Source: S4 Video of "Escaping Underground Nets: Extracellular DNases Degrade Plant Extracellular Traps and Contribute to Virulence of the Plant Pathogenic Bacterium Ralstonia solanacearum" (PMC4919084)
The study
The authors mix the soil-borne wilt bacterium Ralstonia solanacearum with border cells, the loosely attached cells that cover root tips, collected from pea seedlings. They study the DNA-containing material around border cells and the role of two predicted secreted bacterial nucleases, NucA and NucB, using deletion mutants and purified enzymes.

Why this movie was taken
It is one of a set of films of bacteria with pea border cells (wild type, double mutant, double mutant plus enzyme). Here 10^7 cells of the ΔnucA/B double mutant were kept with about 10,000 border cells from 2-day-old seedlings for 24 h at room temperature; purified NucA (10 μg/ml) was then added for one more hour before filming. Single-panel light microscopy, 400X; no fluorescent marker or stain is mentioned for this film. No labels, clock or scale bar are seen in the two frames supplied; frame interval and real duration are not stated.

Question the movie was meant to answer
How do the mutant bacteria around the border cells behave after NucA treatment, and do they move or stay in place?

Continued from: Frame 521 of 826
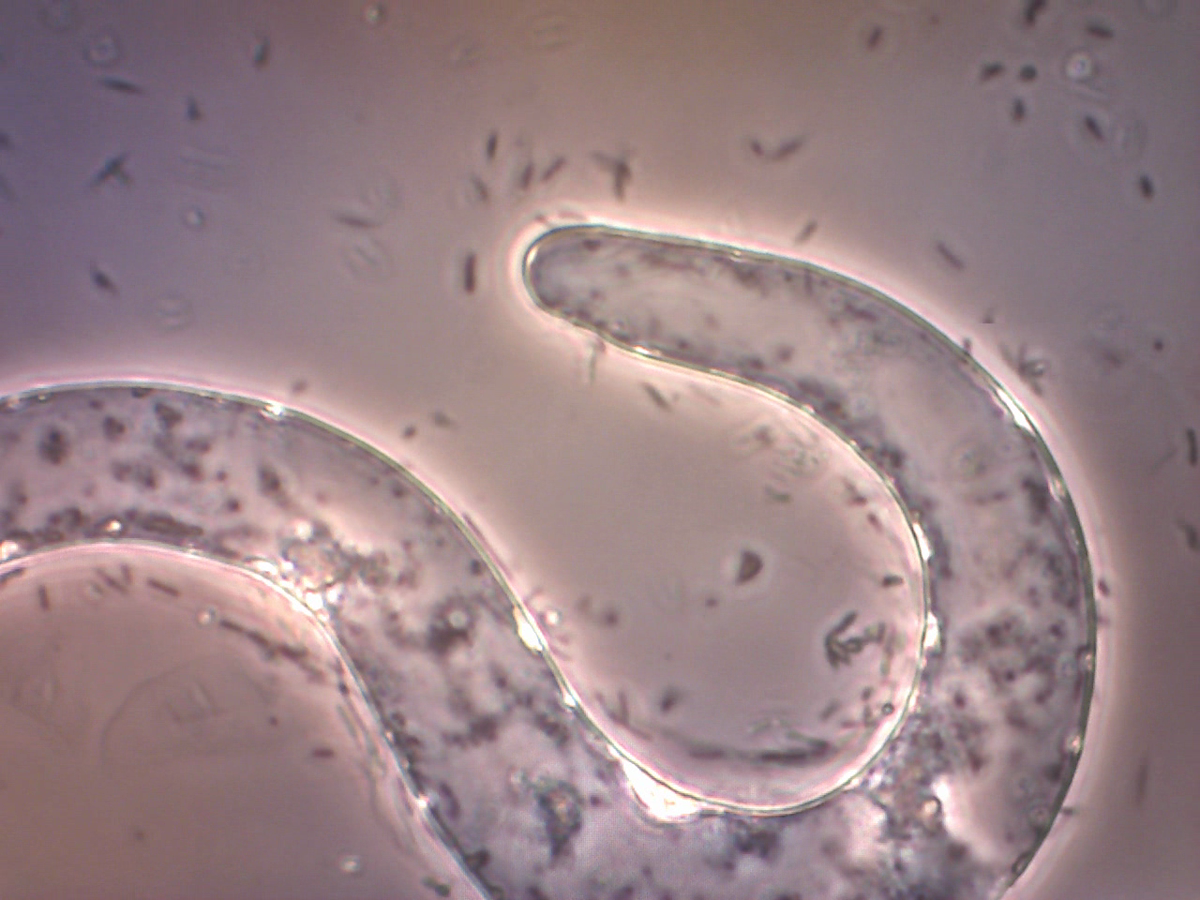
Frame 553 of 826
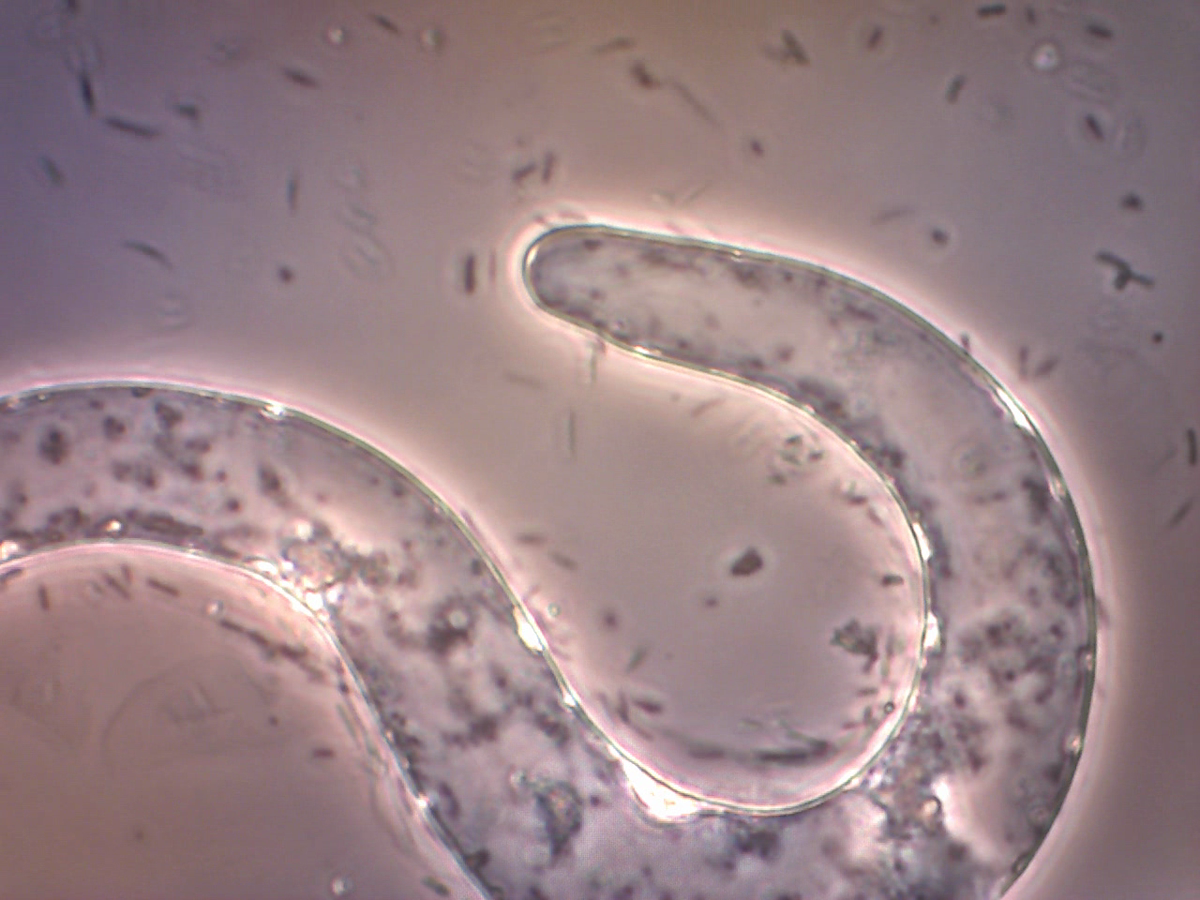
A joined group of *Ralstonia* leaves the border cell's outer wall, which weakens my suggestion that it was held there. The branched group first closes on the wall, lingers for two views, then moves outward into open medium while changing shape. A round particle farther out shifts only slightly, and the other way, so the members' flagella, rather than the slow current, probably drive it. A rod in the gap and one on the wall keep their places as it passes. Linked bacteria can thus be mobile as a unit, and remaining linked need not mean being anchored.

The clump in the bend stays on its base. It gathers, appears briefly as a long, thin, curved strand, then is compact by the next view, so its links still seem elastic, although the strand could include a passing cell. The rod that had stopped under the upper arm is no longer there, so it probably only paused. Several small bodies sharpen nearby, perhaps bacteria rising into focus rather than arriving.

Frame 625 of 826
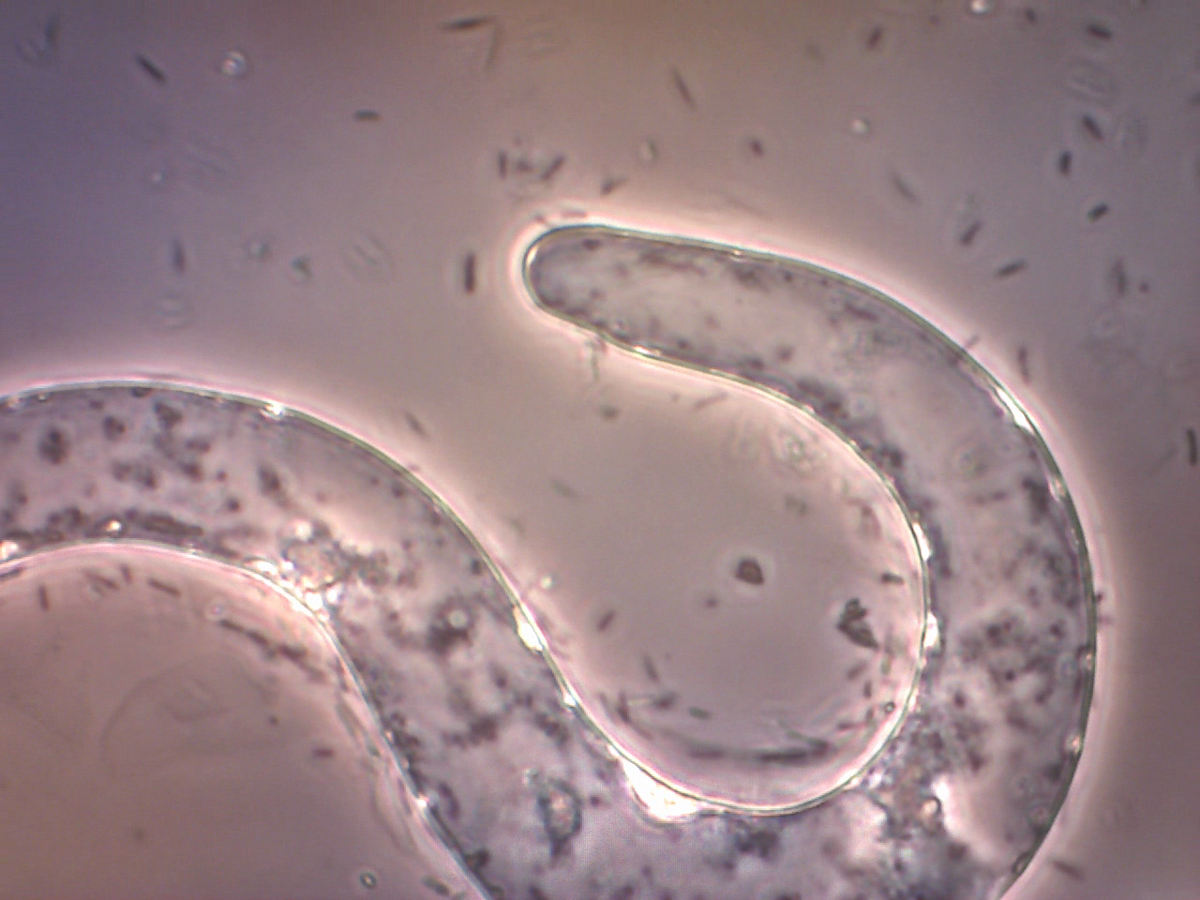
The clearest case of a flexible hold is now a single *Ralstonia* near the border cell's wall, opposite the clump. It keeps its place throughout but turns from a compact dot to a flat rod and then to a steep one, as a cell tethered near one pole would when it swings from end-on to side-on. A second rod lines up beside it, moves apart at a different angle and is then gone, probably a swimmer that met a held neighbour without being captured.

The clump blurs and pales, then returns sharp and upright on the same base while the nearby wall stays in focus, so it probably swings in depth as well as sideways. No member is seen to leave.

A few rods just beyond the border cell's tip stay close together, probably held or linked. Two parallel rods in the bend's mouth appear briefly and vanish. The joined group that left the outer wall cannot be traced securely. After NucA, holding is still partial, and encounters do not necessarily trap a cell.

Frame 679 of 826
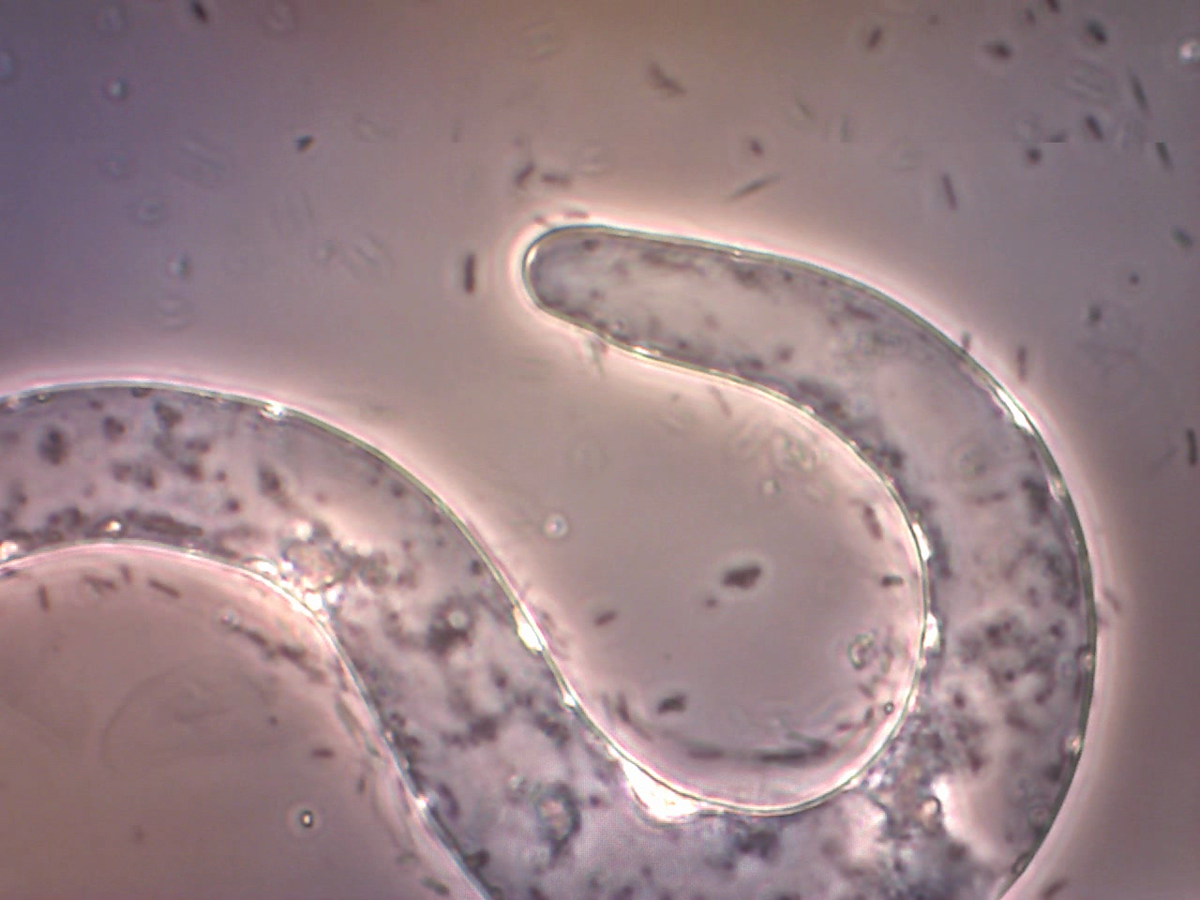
The held *Ralstonia* in the bend open up further than usual, yet regroup. The clump turns pale and loop-like, then spreads into several nearly separate rods along the wall, and within two views closes into a small ring at the same site. Its links, whatever they are made of, are probably long and slack, so brief separation does not mean release.

In the lower bend, a second bacterium joins the rod that has long pivoted there. A paler rod approaches from the side of the dark band, meets the held rod at an angle, lies end to end with it, and the two then turn together as one thick body that sometimes splits into two parallel profiles. This is a capture of a sort, probably by cell-to-cell contact or the same local matrix.

Beneath the upper arm, a bacterium hovers throughout, alternating between dot and rod and shifting by about a cell length, so it is loosely tethered or merely lingering. A round particle leaves the wall, drifts toward the mouth, then almost stops: current here is weak and uneven. The rods beside the tip persist, so retention after NucA remains partial.

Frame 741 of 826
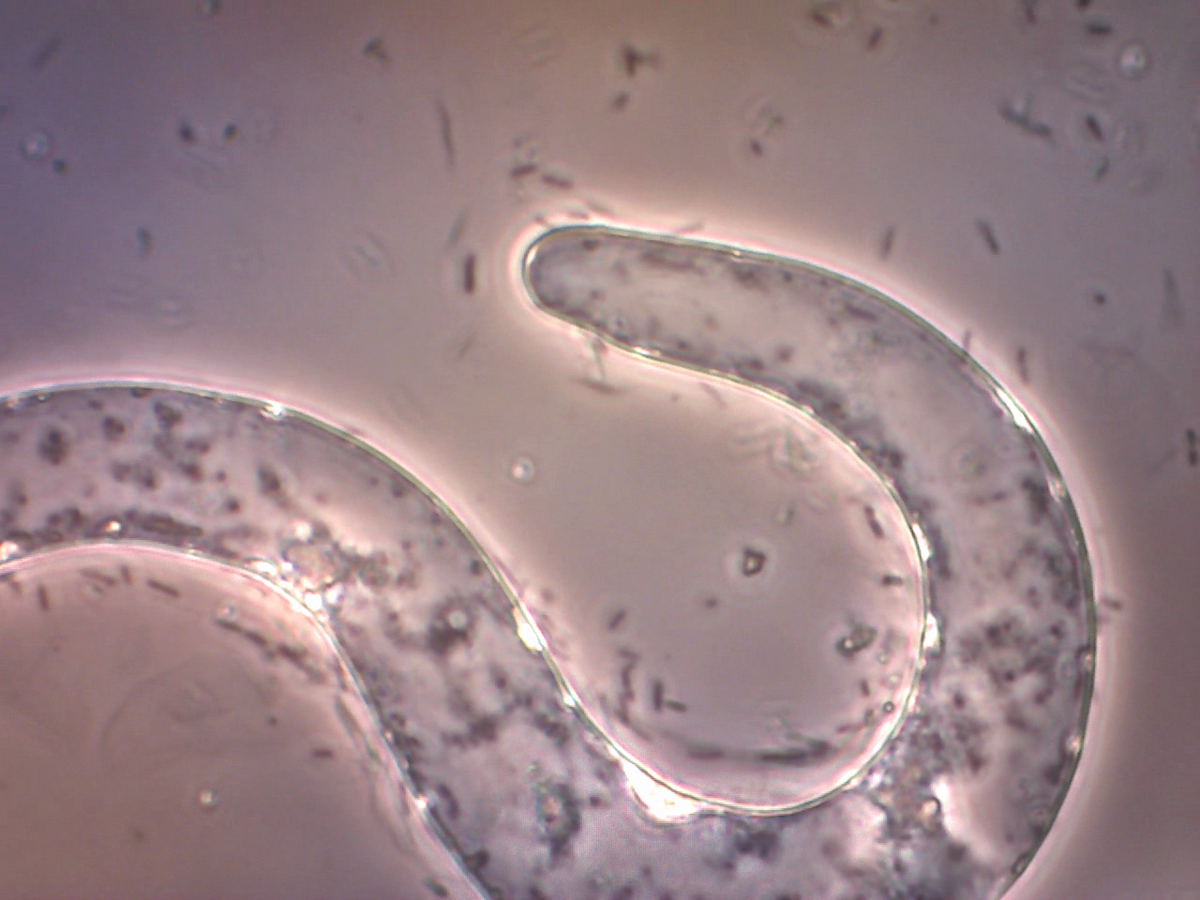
The lower bend gains *Ralstonia* during this interval, so holding is still going on after NucA. A curved group of two joined rods comes down along the inner wall from the side of the mouth, passes the pivoting rod there, and lodges end to end with rods already on the wall, forming a jagged chain that then keeps its place to the end. It travelled as a unit and stopped only on reaching other held cells, so contact with them, or with matrix around them, probably caught it.

Next to it, the thick paired body keeps its place, stretches and shortens, then opens into an upright rod and a flatter one at an angle. This supports its being two bacteria, loosely joined or held side by side.

The original clump sharpens, pales and ends as a dark knot on the same base, with no traceable loss. A round particle creeps toward the mouth while the central body only turns, still consistent with a tether. Outside, rods keep being replaced around the fixed ones beside the tip.

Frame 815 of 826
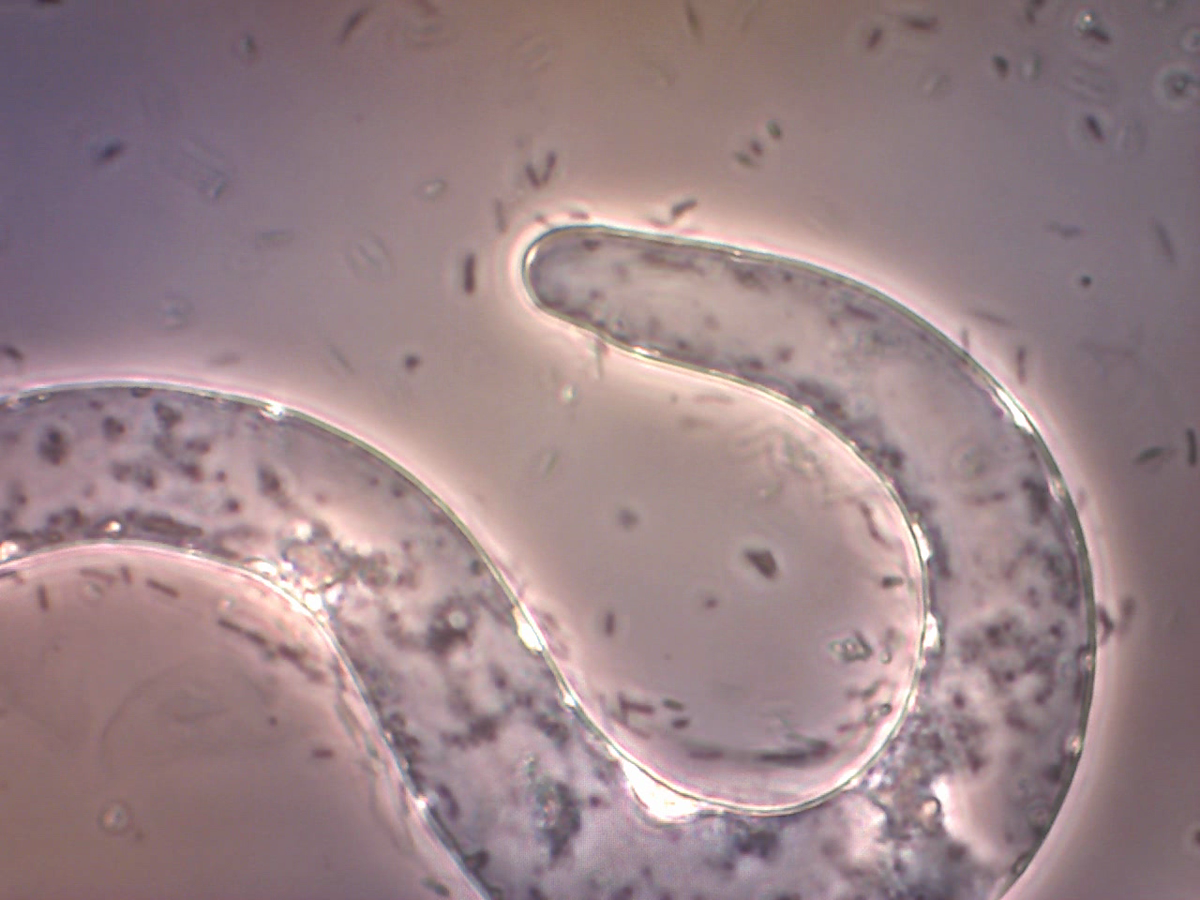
The newcomers in the lower bend are let go again. The jagged chain of *Ralstonia* stays on the wall for most of the interval, then swings off it, meets the paired body in a V and breaks up. A curved two-rod group then moves away, back along the wall past the pivoting rod and toward the mouth, until it fades from focus. That reverses the path by which such a group arrived, so it is probably the same cells, held for about 65 frames and then released. Retention after NucA is thus partly reversible, and I would no longer infer a net gain here. Before this, another two-rod group crosses from the lower wall to the central body, so small joined groups remain mobile.

The paired body stays throughout, changing from oval to ring-like and ending as two short parallel profiles, probably loosely linked cells turning about one another. The original clump throws out a thick curved arm, folds up, pales and closes into a small ring on the same base, with no loss traceable. A round particle, if it is a single one, wanders toward the upper arm, back and forward again, so local current is not steady. The rods beside and beneath the tip never leave, while those in open medium are continually replaced: release is partial to the end.

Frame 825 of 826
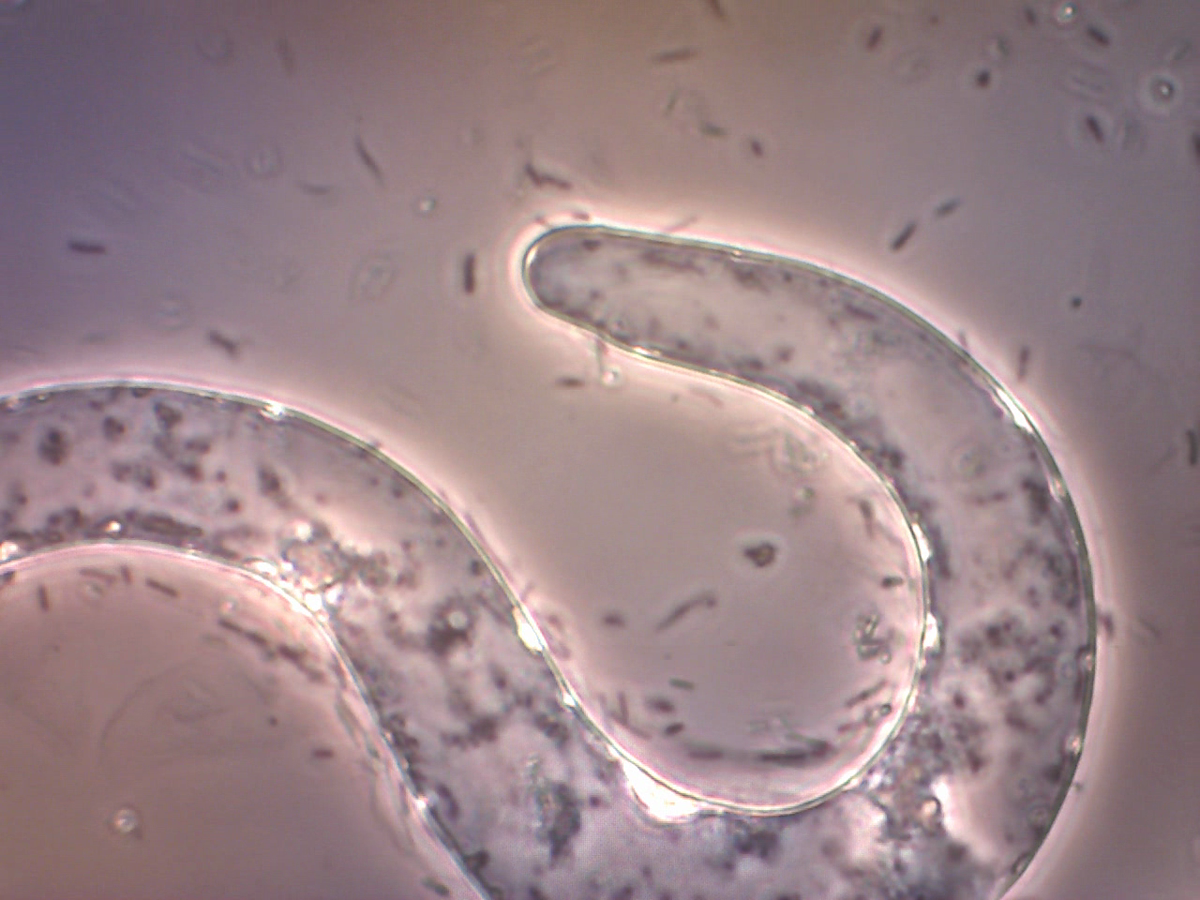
The mutant *Ralstonia* end the film as they began it, with some travelling and some flexibly held. In mid-bend, a curved chain a few rods long appears beside the central body, then straightens and lies slightly nearer the opposite wall, with one end over the small dark dot that has kept its place there. The dot is covered rather than carried off, so it is probably still held. The clump put out a thick dark arm just before, so the chain could be a released piece. It would have had to cross several cell lengths between two views with no sign of parting, however, so a swimming group is more likely, and the clump closes and branches again on its base.

Nearby, a rod turns from upright to flat without leaving, as a tethered cell would. A round particle drifts up to the rod beneath the tip, which still does not swing.

NucA-treated mutants can therefore move around this border cell, but without an untreated comparison their freedom cannot be credited to DNA cutting from this film alone.

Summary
Root border cells release a slime of polysaccharide, protein and DNA that, in other work, protects the root tip until DNase destroys its DNA (PMC7793654). This *Ralstonia* mutant lacks two nucleases, so the added NucA tests whether one can restore its freedom. The DNA is unstained and cannot be followed here.

From the start, mobile and held bacteria coexist around one bent border cell. Single rods swim in mixed directions (frames 1–79) and cross the bend (399–411, 509–521), more than ten times faster than the slow current that carries particles, a filament and some rods outside (221–293, 409–451). Inside the bend the fluid is nearly still. A clump stretches and recoils on one base from 1 to 825. Pieces of it part and rejoin (1–61, 101–119), but none is proven to escape. Smaller groups trade members: a rod leaves a held pair (363–365), another joins it (633–645), and a two-rod group lodges in the lower bend (709–723) and later leaves (789–813). Rods beside and beneath the border cell's tip never leave. No steady trend toward release or capture appears.

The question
After NucA treatment, many mutant bacteria move around the border cell, while others stay held to it, to the glass or to one another. Both behaviours are clear, with swimming best shown in 399–411 and 509–521, and holding by the clump and tip rods from 1 to 825.

What NucA did is answered only partly. In this film about 45 of some 70 dark bodies in the medium stay in place. In the companion film of the same mutant without enzyme, about 140 of 155 do, many in a broad halo around the border cell that is missing here; with NucB it is roughly 27 of 80. That fits NucA freeing bacteria, but each film is a single field, the DNA is invisible, and most of the treatment came before filming. The rods that stay could be held by undigested DNA, other slime polymers or direct adhesion.

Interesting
1. The clump in the inner bend repeatedly extends and recoils on one base, and even parted pieces come back (1–61, 101–119, 387–409, 625–679). Its links may be a nuclease-resistant polymer, or direct cell-to-cell contacts. I am confident of the elastic behaviour, not of its material. DNA and polysaccharide stains, followed by DNase or glycan-degrading enzymes during filming, would test this.

2. Joined bacteria can travel as a unit, most clearly a group leaving the outer wall (539–555) and the two-rod group that lodged and left again (709–813). Linked cells may therefore disperse together, if their flagella drive them. I am fairly sure, since nearby particles hardly move. Nonflagellated mutants and tracer beads would test it.

3. The border cell shows no evident streaming, and its dark bodies keep nearly the same arrangement from 1 to 825, except for one granular body in the lower limb that slowly reshapes. Border cells are described as viable after they detach (PMC7793654), but this one may be dead or quiescent after 24 h with the pathogen, and might then be releasing its own DNA. The stillness is fairly certain over the film's unknown duration, but the cause is a guess. Viability dyes on cells with and without bacteria would test it.

